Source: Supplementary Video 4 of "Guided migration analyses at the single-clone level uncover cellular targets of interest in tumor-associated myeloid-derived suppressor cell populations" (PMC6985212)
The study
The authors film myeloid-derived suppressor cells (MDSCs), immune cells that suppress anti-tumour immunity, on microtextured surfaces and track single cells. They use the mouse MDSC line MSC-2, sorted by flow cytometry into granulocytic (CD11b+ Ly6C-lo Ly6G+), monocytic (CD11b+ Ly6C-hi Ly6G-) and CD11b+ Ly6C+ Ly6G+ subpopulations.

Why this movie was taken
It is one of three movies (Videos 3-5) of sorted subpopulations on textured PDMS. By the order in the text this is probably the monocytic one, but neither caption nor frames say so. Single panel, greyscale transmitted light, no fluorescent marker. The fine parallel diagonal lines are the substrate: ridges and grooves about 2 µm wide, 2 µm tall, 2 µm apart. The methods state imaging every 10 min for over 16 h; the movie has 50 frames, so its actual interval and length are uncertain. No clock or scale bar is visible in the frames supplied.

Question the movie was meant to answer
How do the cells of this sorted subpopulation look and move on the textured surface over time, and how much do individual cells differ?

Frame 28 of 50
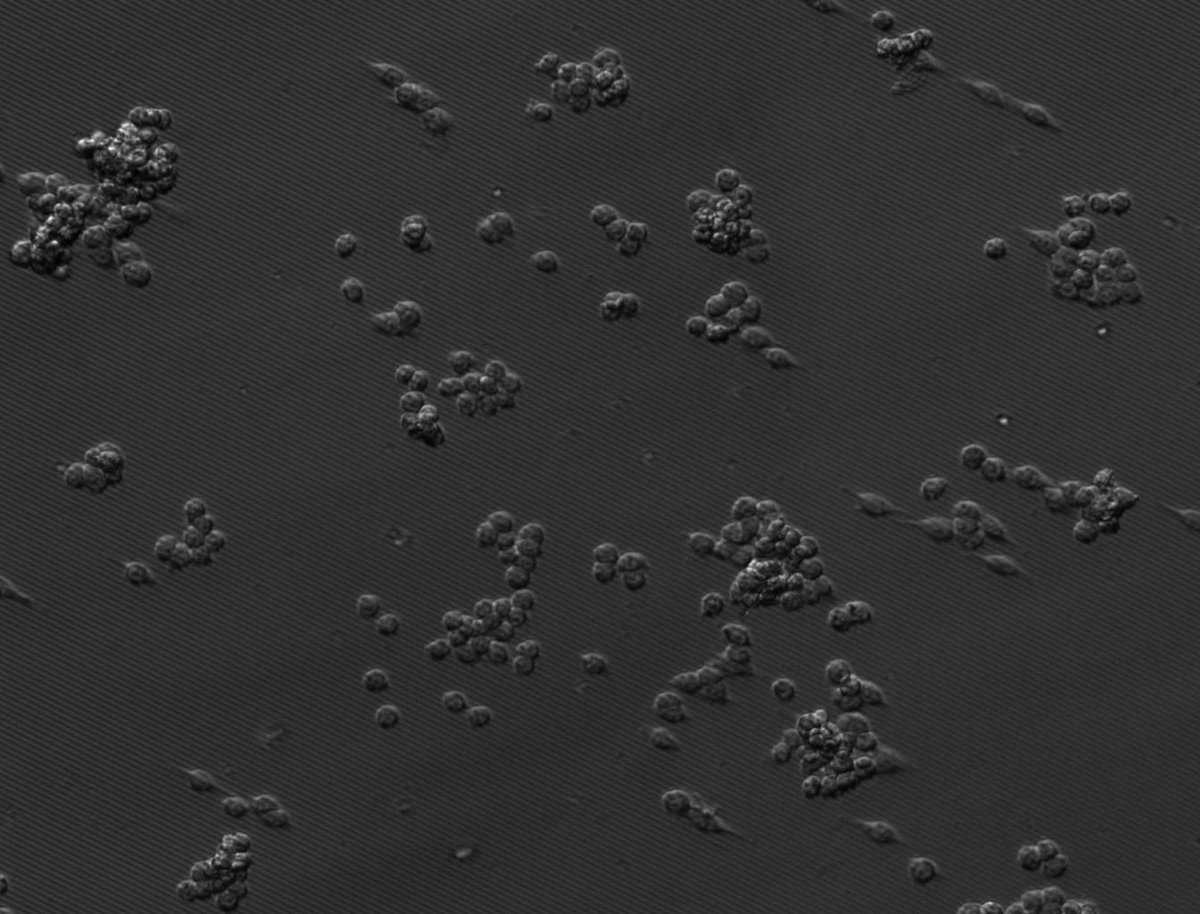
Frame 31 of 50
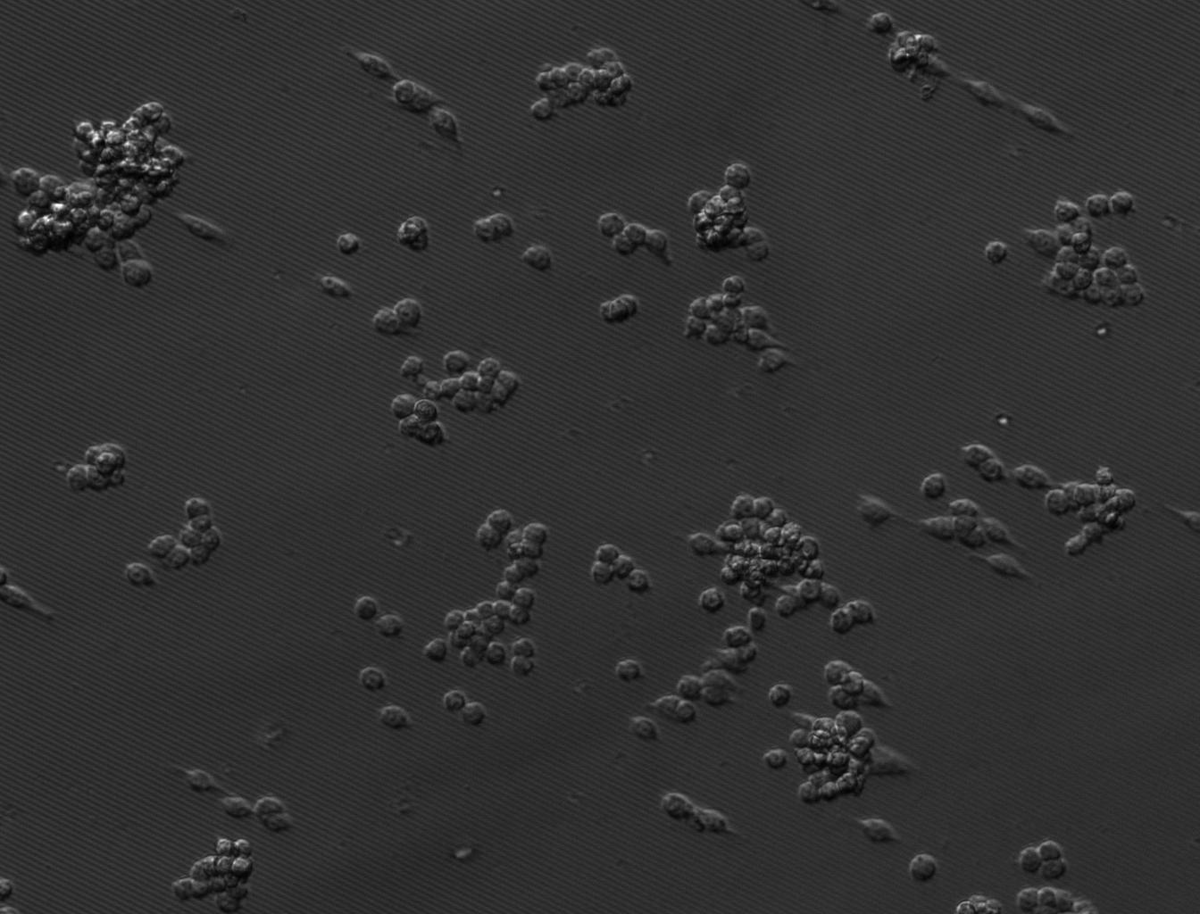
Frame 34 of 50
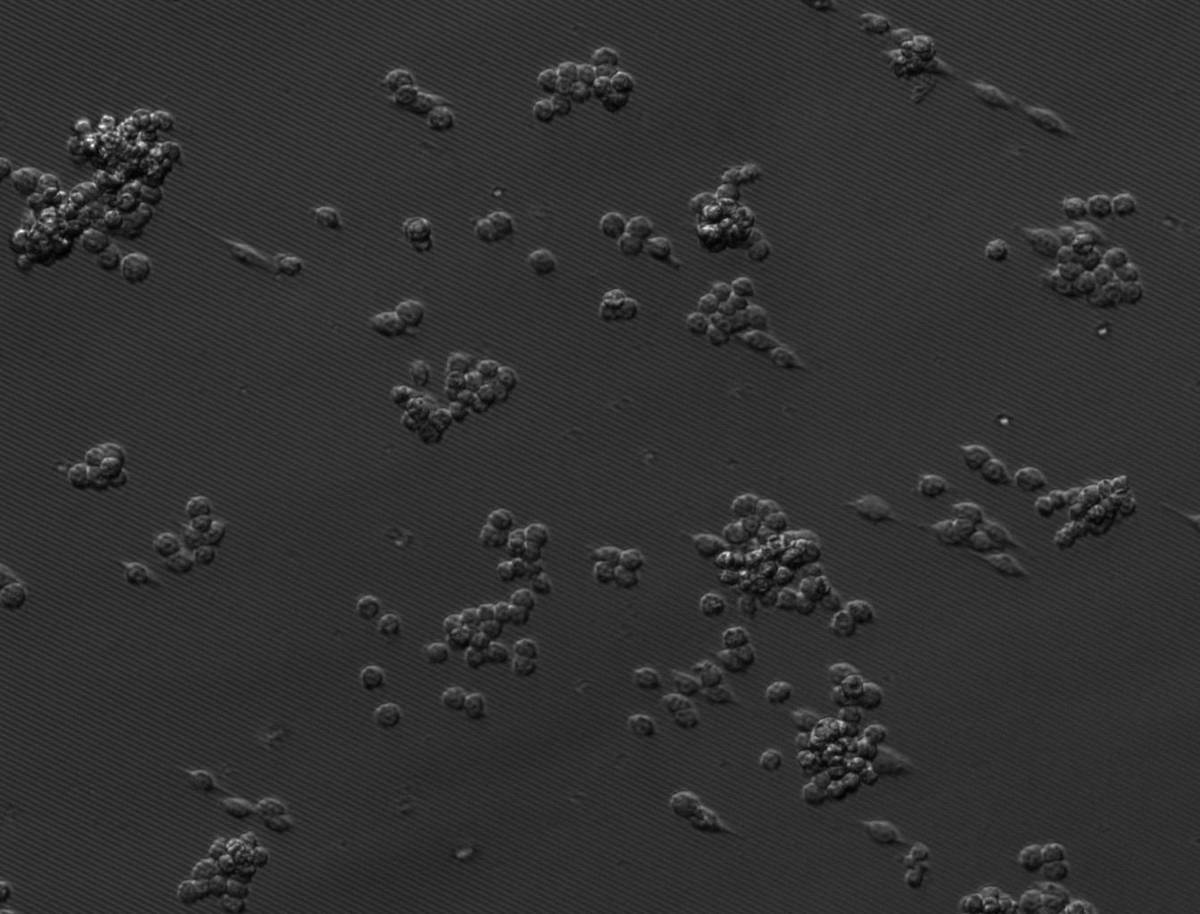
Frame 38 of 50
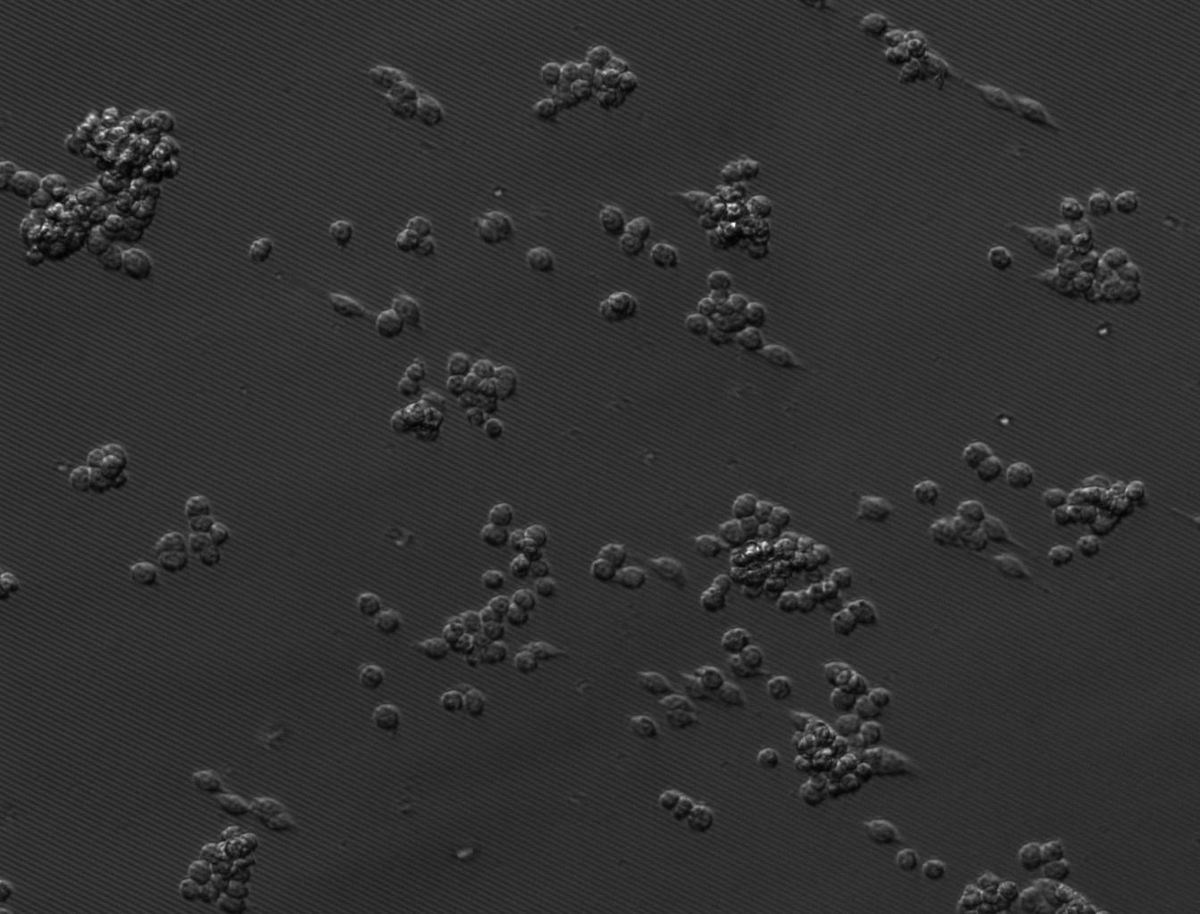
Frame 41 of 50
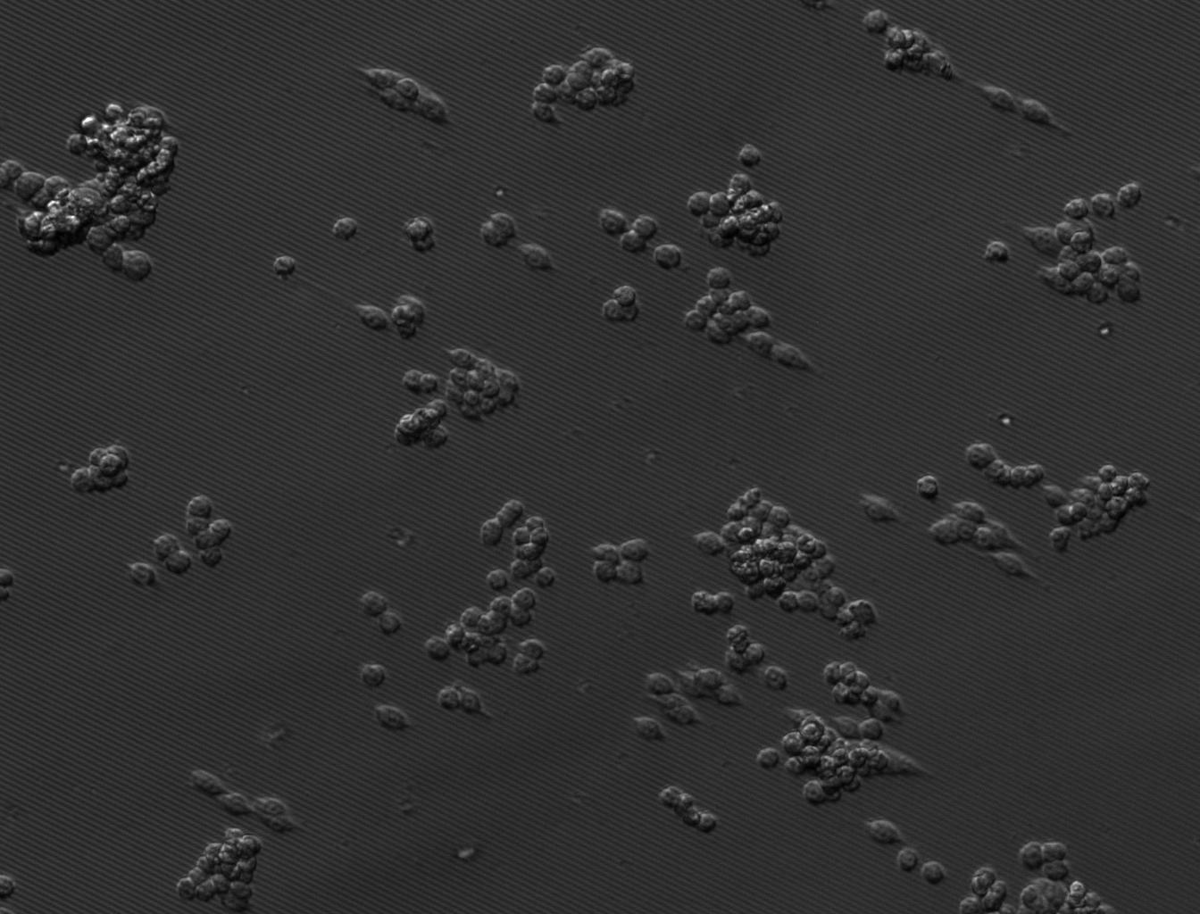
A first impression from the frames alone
A round cell goes out toward the escapee, turns, and returns close to where it began. The frames show this cell almost still until about frame 27. It then moves roughly 3-4 diameters along the ridge axis toward the oncoming spindle (31-38), reverses (38-40), and comes back beside the escapee's fibre (40-44). After an oblique detour (45-48) it ends within about one diameter of its starting point. Notes 7-12 describe each leg but not the near-closed loop. Inference: it may be held by its own unseen tether, follow deposited membrane or matrix, be guided by the other cell's fibre, or simply turn at random on a one-dimensional track. Reaching out before contact also leaves short-range attraction possible.

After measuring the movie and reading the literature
Cell walks out, passes another, mostly comes back
One immune cell on a grooved surface travelled about five cell widths along the grooves, slid past an oncoming cell, turned and covered about two thirds of the way back; why it turned was not tested, and large turns were rare but not unique to it.

The cause of this cell's turn was not tested: no membrane label, no fibre cutting, and no random walk fitted to other cells. What follows separates what is seen, in one cell, from what is inferred.

Seen. The cell stays within about 5 px of its place in 12 of 12 sampled frames 1-27, then travels 107 px (about 77 um, nearly five visible diameters) along the ridges by frame 38. Enlarged frames 32-39 show the spindle-shaped escapee keeping its processes and slipping beneath the round cell, so an identity swap is unlikely though not excluded. From frame 38 it comes back along the same lane.

The 'near-closed loop' is too strong. Closest approaches are 35.6 px at frame 44 and 34.5 px at frame 50, about one and a half diameters short. Between them it goes out again and 15-18 px across the ridges, and the last approach rests on one 22 px step.

Contact inhibition fits poorly: after touching at 34-36 the cell goes 33 px further out and turns with the other body about 100 px away. No tether to the origin is visible. The escapee's fibre lies along the return lane, but is nearly parallel to the ridges, which the cell had already followed outward.

Are such turns special to this meeting? They are rare but not unique. Excursions of 44 px or more occur in 6 of 256 automated tracks on texture. Of four inspected, three stand: a Video 3 cell turning with no contact or fibre seen, a Video 2 spindle likewise, and a Video 3 cell that turned after passing a neighbour; one was a division and two were not inspected. Against my reading, this movie gives 0 of 32 others (only three of the 32 ranged over 60 px), and only one of the three kept tracks is as large as the target's. A walk fitted to this cell's own steps makes a proportional return in 28% of walks over two diameters, but only 3% combine it with an excursion this large.

The source paper plots shuttling and looping tracks in Figs 1D and 2E without analysing them. The nearest opened paper reports out-and-back motion with footprint memory in epithelial cells on lines; walk-past is a recognised collision outcome. What is left as new is a single example. I favour ordinary ridge-guided reversal with an incidental meeting, about 65%; footprint or fibre guidance remains possible and untested.

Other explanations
1. Guided on the return by the escapee's fibre, about 12%. For: a thin fibre from the spindle's rear lies along the return lane, clear at 44-45. Against: it runs nearly along the ridges, so the two are confounded; the outward leg used the lane before the fibre was there; the cell left the lane at 45-49; 2 of 3 kept comparison tracks turned with no fibre or contact seen.
2. Its own footprint, about 10%. For: the return retraces the lane, and footprint memory is known on 1D lines. Against: no deposit visible; ridges alone impose the lane.
3. Identity swap, about 5%. For: touching bodies at 34-36 and fast shape change. Against: continuous shapes and processes in a check.
4. Own tether, about 4%. Against: no line to its origin in frames 37-40, and the 45-49 detour is not simple recoil; a sub-resolution tether is not excluded.
5. Contact inhibition of locomotion, about 4%. Against: after touching at 34-36 it goes 33 px further out (-74 at 36 to -107 at 38) and turns when the bodies are about 100 px apart (by eye). For: a 5 px back-step at 36.
Attraction on the outward leg is untested: a long process pointed at the escapee at 32 before contact, but it is one event on the only easy axis.

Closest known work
Nearest: PMC8257581 (opened at passages): isolated MDCK cells on 1D fibronectin lines oscillate beyond cell size and are drawn back to visited areas by their own footprint; same out-and-back form, different cells, printed lines, many cells, regular oscillation, no meeting.
PMC6985212 (source, opened): same cells and surface, tracks with reversals and loops plotted; returns and meetings not analysed.
PMC5161303 (opened at passages): head-on collisions on stripes end in reversal, sticking, walk-past (1.6% in neural crest) or chaining; same walk-past outcome, other cells, no later return described in the passages read.
PMC3773336 (abstract only): 1D collision assay. PMC9221529 (abstract only): MDSC migration under flow.
Left as new: one example of walk-past followed by partial return in an MDSC line on ridges.

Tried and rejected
Exact closure of the loop: not supported (34.5 px short). Drift: 1-4 px. Identity swap: not supported, not excluded. Contact inhibition: wrong timing. First search with strict size limits found 1 excursion of 44 px or more in 59 tracks of three movies but under-sampled elongated movers, so limits were widened. The widened search misses the target's outward leg because the cells merge at 34-36 and recovers only its return (36-38-50, legs 30/73): a partial positive control, so the counts may miss other encounters. A Video 3 candidate (39-42-49, legs 109/71) was a division. Two Video 3 candidates, near (417,35) and (831,600), were not inspected. Video 2 segmentation was poor, so 1/78 is not a rate. The walk fitted to other single cells was not run.

